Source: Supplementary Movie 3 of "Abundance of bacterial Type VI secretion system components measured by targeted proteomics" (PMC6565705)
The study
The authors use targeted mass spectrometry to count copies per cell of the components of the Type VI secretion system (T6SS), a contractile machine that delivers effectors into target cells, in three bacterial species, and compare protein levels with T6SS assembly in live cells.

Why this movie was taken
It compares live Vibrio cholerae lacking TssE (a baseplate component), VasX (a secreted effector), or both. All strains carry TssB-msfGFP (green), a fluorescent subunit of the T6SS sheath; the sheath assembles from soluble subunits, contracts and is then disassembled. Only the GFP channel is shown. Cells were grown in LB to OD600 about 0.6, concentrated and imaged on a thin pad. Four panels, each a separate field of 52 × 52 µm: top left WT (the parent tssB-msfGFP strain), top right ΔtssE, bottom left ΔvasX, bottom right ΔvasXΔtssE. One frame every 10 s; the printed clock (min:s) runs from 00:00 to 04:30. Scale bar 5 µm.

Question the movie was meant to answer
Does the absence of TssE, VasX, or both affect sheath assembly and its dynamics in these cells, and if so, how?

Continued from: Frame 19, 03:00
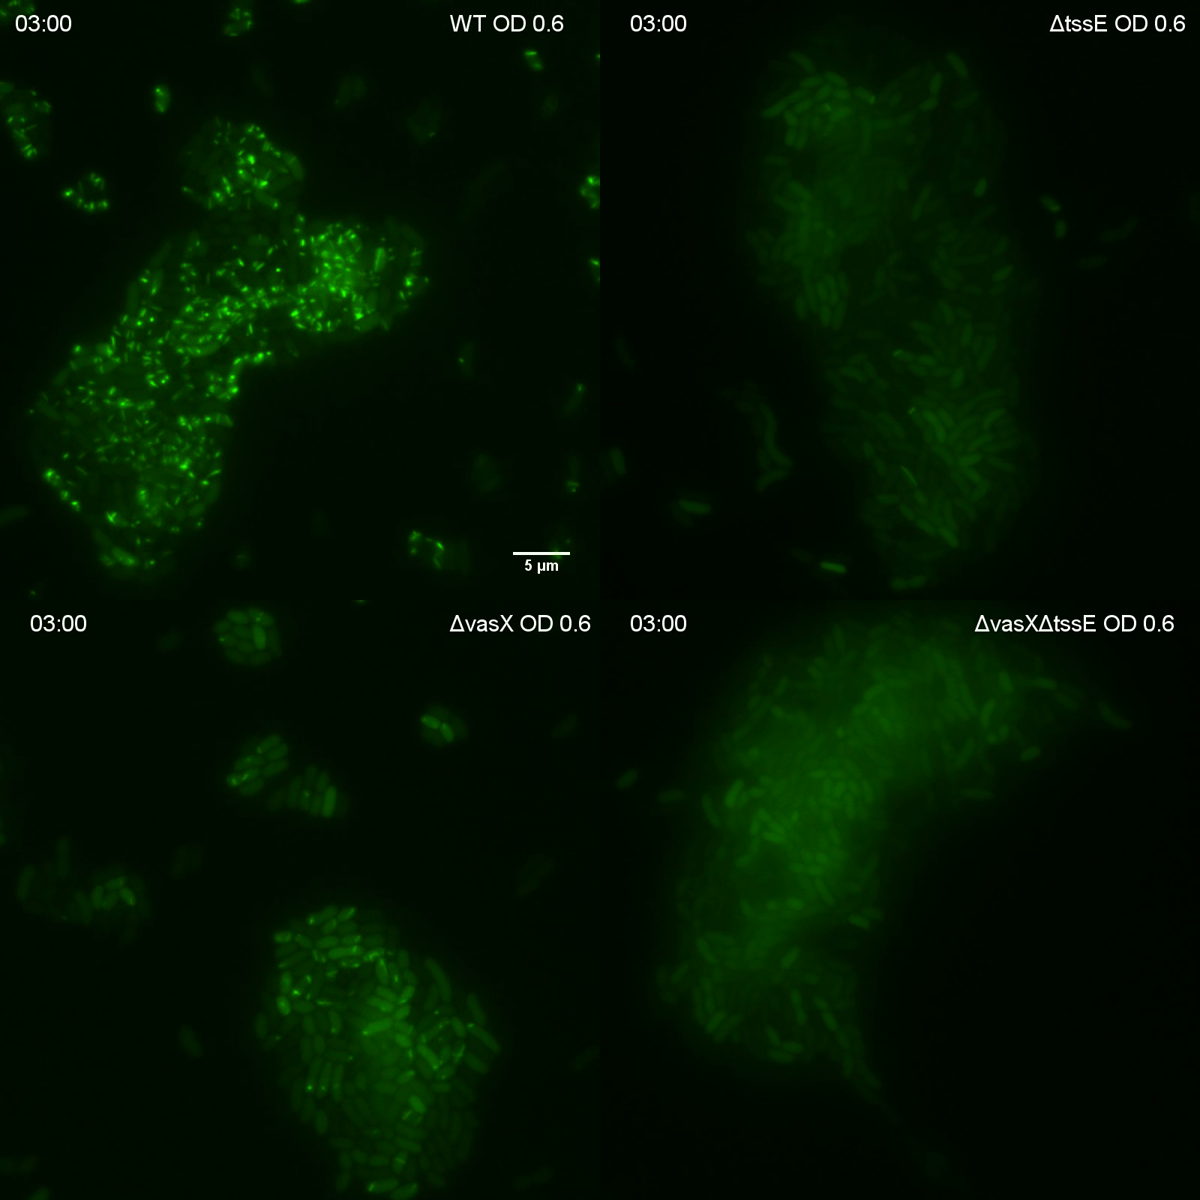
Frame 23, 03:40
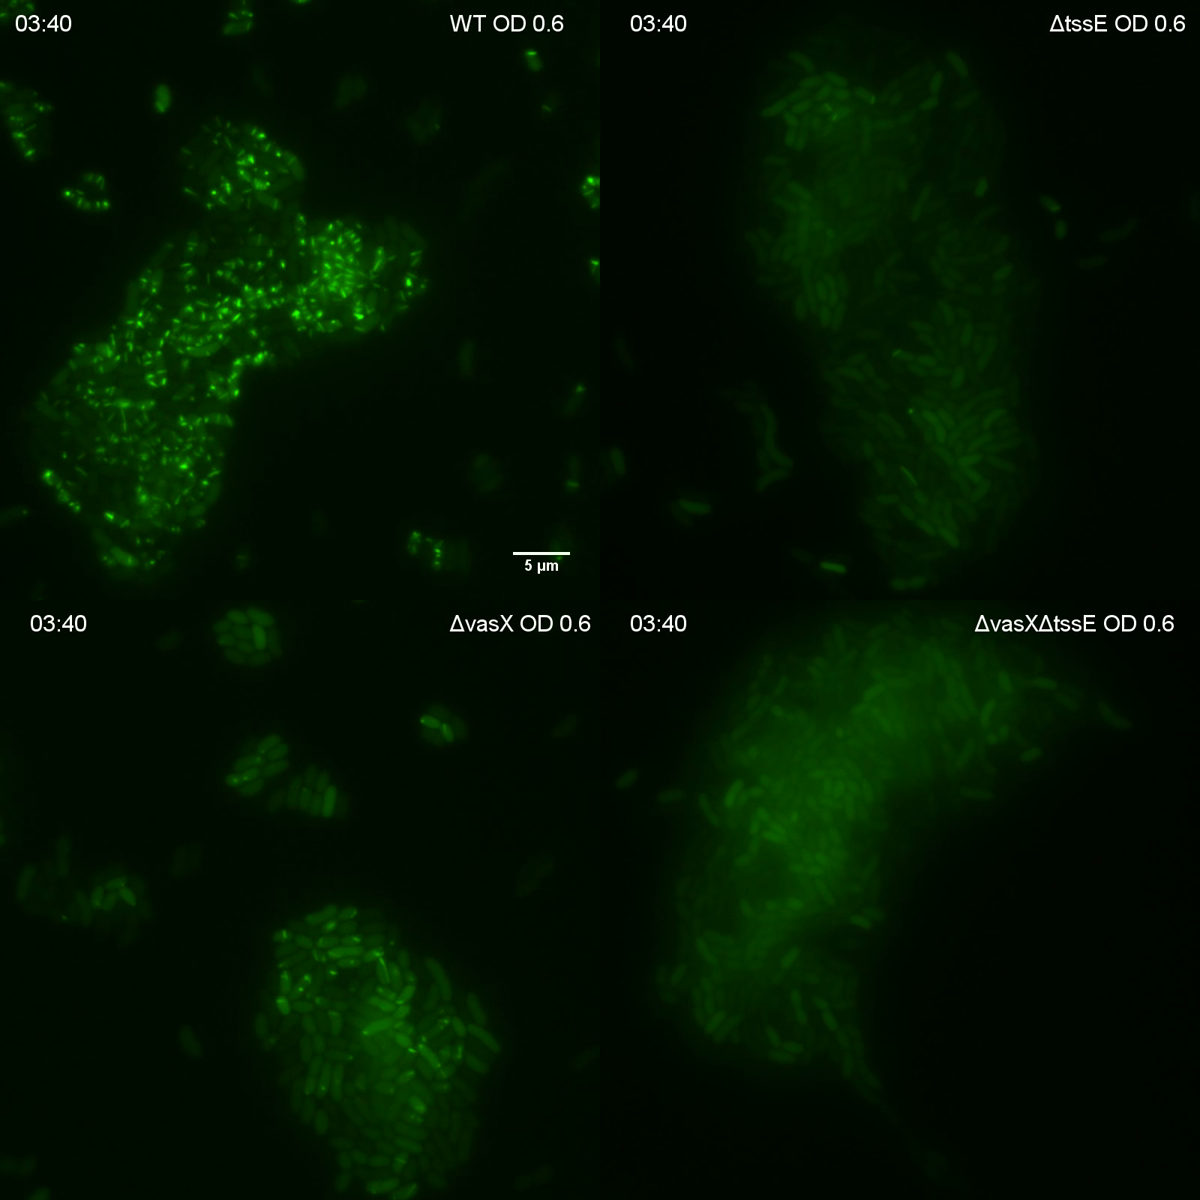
Wild-type cells show the sheath cycle most clearly where they lie apart from the cluster. Beside the cluster's concave edge, one cell loses its small focus within about 20 s and becomes evenly lit. Another isolated cell trades its bright spots for a diffuse glow across its whole body while its total signal stays almost constant. TssB therefore probably returns to the soluble pool, as expected from ClpV disassembly, because bleaching would not light up the cell body. A third isolated cell, evenly lit at 03:00, grows a new line to about 0.8 µm, and in a small outlying group a row of foci strengthens. The long sheath near the cluster's free end has broken into a spot and a shorter line.

ΔvasX cells do both as well: one small group loses its faint spots, while a line becomes distinct in a cell of another. Their sheaths still turn over, though fewer stand at once.

ΔtssE cells also cycle. A line that had held its length since the start shortens from 03:20 and is a compact, brighter spot at 03:40, as expected from contraction. In the cluster, another cell lights up a new sheath between 03:20 and 03:40. Some sheaths without TssE can therefore start, wait for minutes and then probably contract. The double mutant stays diffuse, so losing VasX as well leaves even less assembly.

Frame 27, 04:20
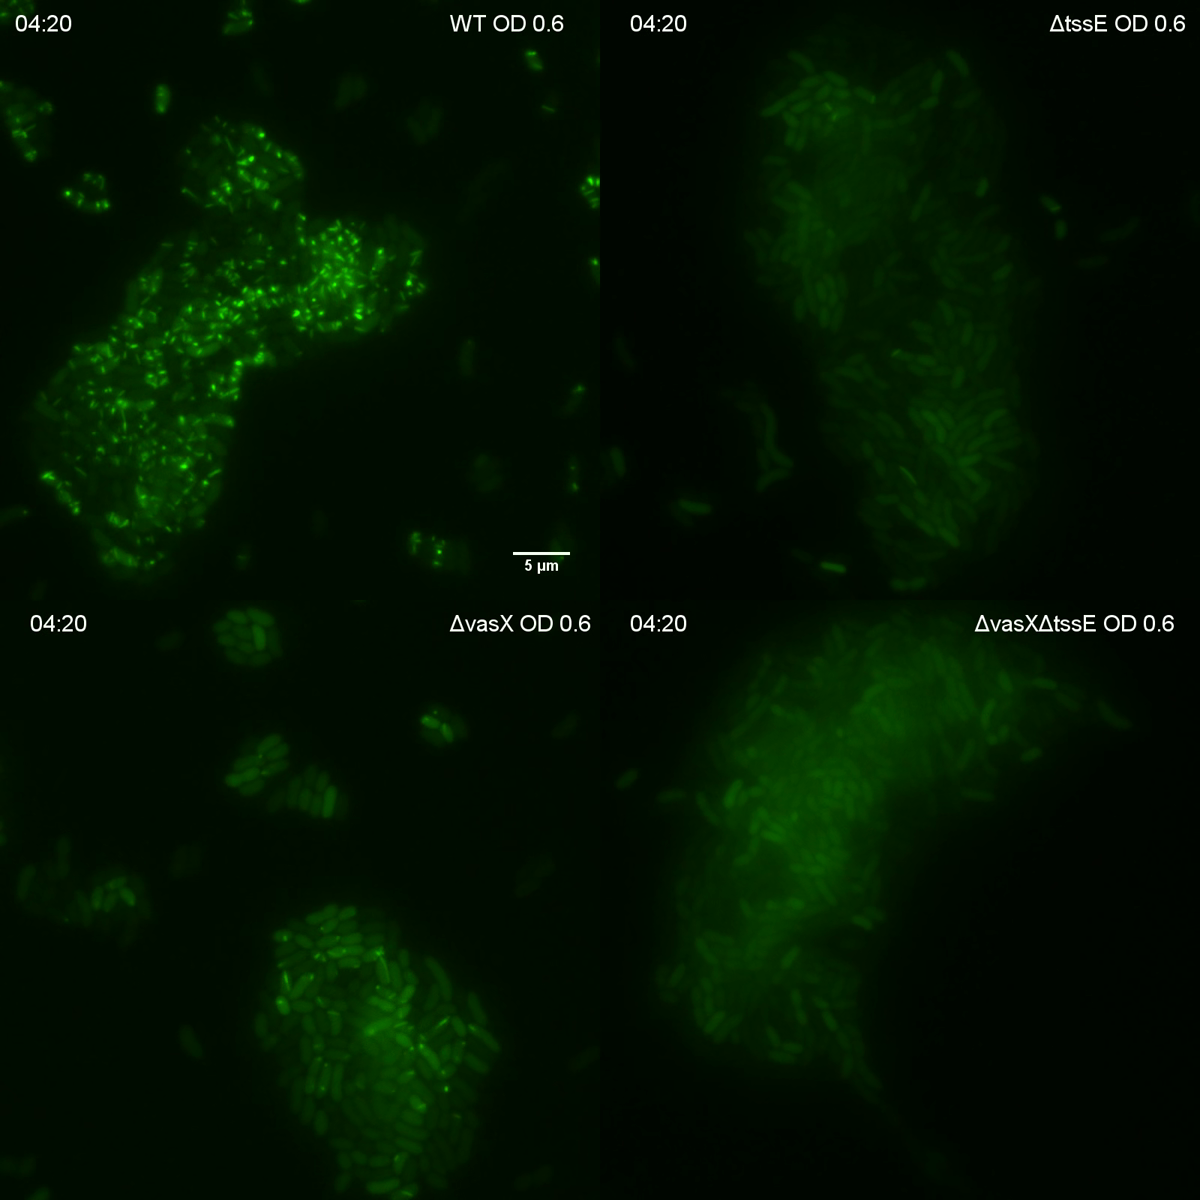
Wild-type cells can apparently run the sheath cycle again from the same subunits. The isolated cell that had traded its spots for a diffuse glow begins to show faint bands again by 04:10 while the rest of its body dims slightly. This probably means that TssB released by ClpV is reused within tens of seconds; new synthesis would not explain the dimmer cytoplasm. In another isolated cell the new sheath keeps growing, from about 0.8 to 1.2 µm, across the cell. The long sheath near the cluster's free end is gone as a rod, and a bright spot marks one end of its cell. In the cluster, individual foci still come and go while overall density holds.

In ΔvasX cells, a new spot appears at 04:10 in a previously diffuse cell of a small group, and a compact spot stands out at the main cluster's margin, while another small group has lost the foci at its edge. Turnover thus continues without VasX.

In ΔtssE, the sheath that had shortened to a bright spot at 03:40 breaks into faint remnants and has vanished by 04:10, while the sheath started at about 03:30 stays and other lines persist. Shortening, brightening and then loss within about 50 s is the expected order of contraction and disassembly, and the cells around it stay equally sharp. TssE is thus probably not essential for either step. The double mutant remains diffuse.

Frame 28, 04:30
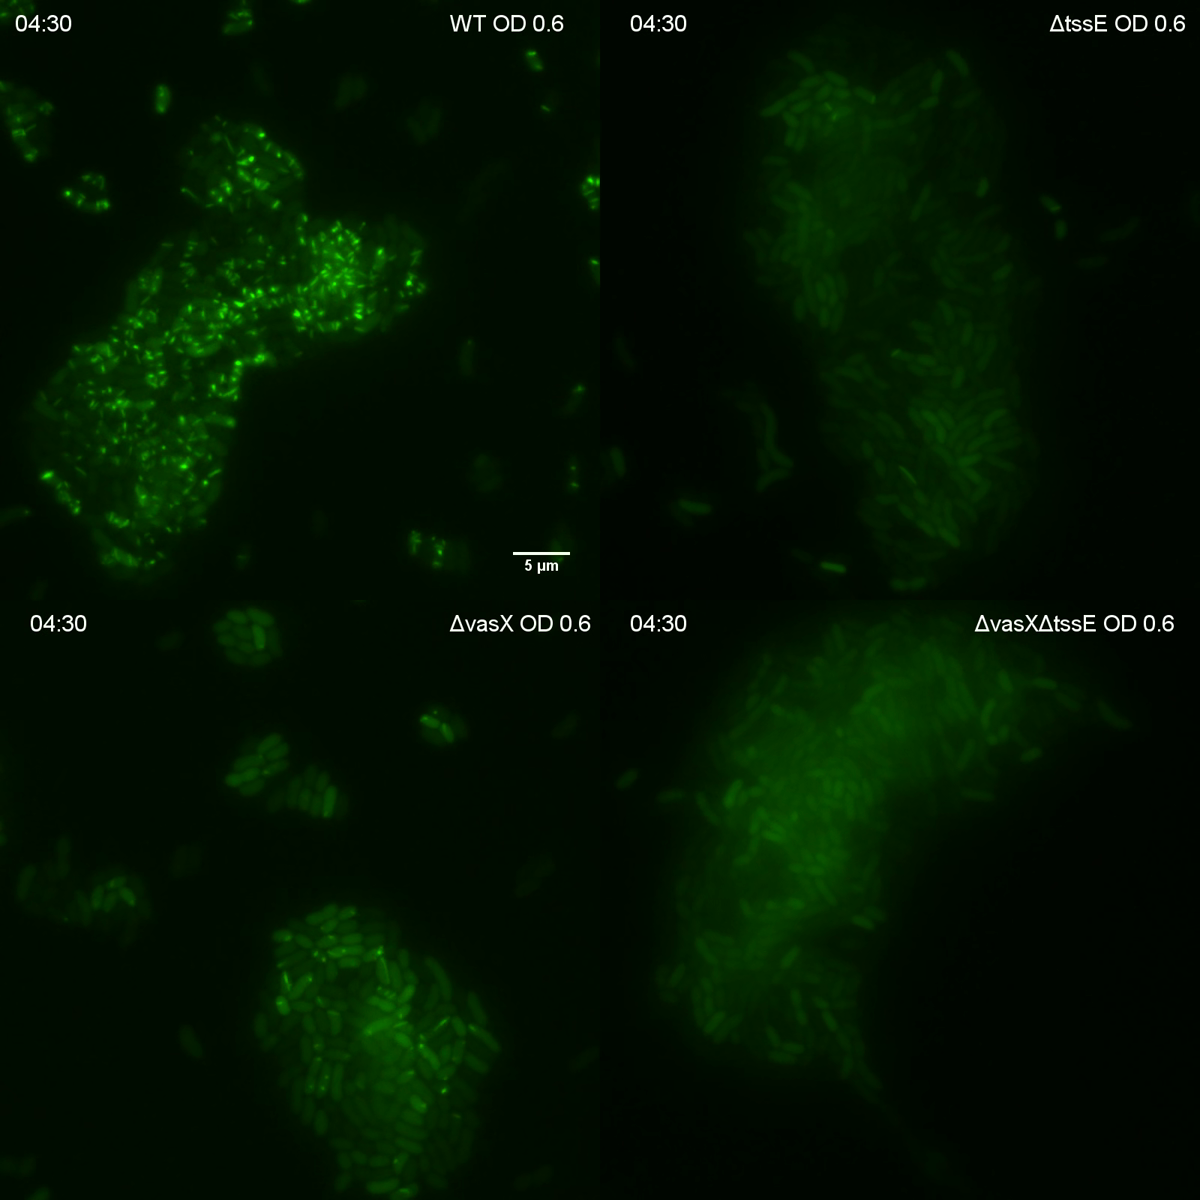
Wild-type cells give a likely firing in this final step. In the isolated cell that had been growing a new sheath, the line is about 1.2 µm at 04:20 and about 0.7 µm and brighter at 04:30, close to the halving that contraction causes in other work (PMC5511345). Most other sheaths outlast these 10 s, as expected if each takes tens of seconds to build and recycle. ΔvasX cells keep most of their spots, with a few small gains and losses. ΔtssE cells keep their lines, including the two sheaths started during the movie, and the double mutant stays diffuse.

Over the whole movie, TssE loss leaves TssB abundant but mostly unassembled, which points to rare initiation; the few sheaths that form can still start, shorten and vanish. VasX loss leaves turnover going with fewer standing sheaths. In other work VasX binds the baseplate parts TssF and TssK and the chaperone TssA (PMC8668125), so it may help stabilise the complex that starts a sheath. Losing both looks worse than losing TssE, since no sheath is seen to start or end. With one field per strain and 10 s sampling, rates of initiation, firing and ClpV disassembly cannot be separated.

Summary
The type VI secretion system is a contractile injector. TssB/TssC subunits polymerise as a sheath on a baseplate; in other work, the sheath fires within milliseconds, shortening to about half (PMC5511345), and ClpV returns its subunits to the soluble pool. TssB-msfGFP shows how each cell divides TssB between sheaths and pool. From 00:00 to 04:30, wild-type cells kept many foci and short rods while individual ones came and went. One isolated cell was evenly lit at 03:00, grew a sheath to about 1.2 µm by 04:20 and shortened it to about 0.7 µm by 04:30. Another traded bright foci for a diffuse glow by 03:40 at nearly constant total signal. One long sheath dimmed from 02:20, was in pieces at 03:40 and was gone as a rod by 04:20. ΔvasX cells started with fewer sheaths and more diffuse TssB; two of their sheaths shortened and brightened at about 01:00 and 01:20, and their foci thinned by 04:30. ΔtssE cells kept TssB almost entirely soluble, but their few sheaths cycled: two spots vanished by 00:40, new sheaths appeared at 02:00 and by 03:40, and one line became a bright spot by 03:40 and was gone by 04:10. The double mutant stayed diffuse throughout.

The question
The movie answers partly. It is clear on assembly: at 00:00 and every later time, TssE loss leaves abundant TssB with about ten or fewer distinct sheaths in the field, while VasX loss gives a milder reduction. With both missing no sheath is convincing, although haze over the thick cluster could hide rare ones; at higher density in the companion movie (OD 1.5), ΔtssE cells again show scattered sheaths and the double mutant almost none. On dynamics, neither protein is absolutely required: wild-type (04:20 to 04:30), ΔvasX (00:50 to 01:20) and ΔtssE (03:20 to 03:40) sheaths each show a shortening that looks like contraction, and new sheaths start in all three. Rare starting, rather than slow growth, best explains ΔtssE, because its new sheaths appear within 10 to 20 s. Sampling every 10 s cannot resolve contraction itself, and one field per strain gives no reliable rates.

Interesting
1. The isolated wild-type cell became diffuse as a whole, then began to rebuild foci. Sheaths in one cell may share a limited pool and so rise and fall together. Moderately sure of the switch, unsure of the cause, since focus may contribute. Test: track total and sheath-bound TssB per cell at 1 s intervals, with ClpV labelled.

2. ΔvasX cells lose about a third of their distinct foci over the movie, much of it in the first 30 s, while the wild type loses about an eighth. Without VasX, starting may lag behind disassembly, or focus may have drifted. Low confidence, because at OD 1.5 the companion ΔvasX field gains foci instead. Test: repeat fields at both densities, vary the light dose, complement vasX, and try a toxin-inactive VasX to separate structural from toxic roles.

3. A ΔtssE line held about 0.6 µm for more than three minutes, then shortened to a brighter spot and vanished within about 50 s; another line lasted the whole movie. The first behaves like a sheath that waited, contracted and was recycled, not like an aggregate, yet other work saw only polar foci and no contractile sheaths in ΔtssE (PMC7545191). The lasting line could be a sheath still waiting or an aggregate. Moderately sure of the first, low confidence on the second. Test: faster imaging with ClpV labelled, cryo-electron tomography, and deletion of another baseplate gene.

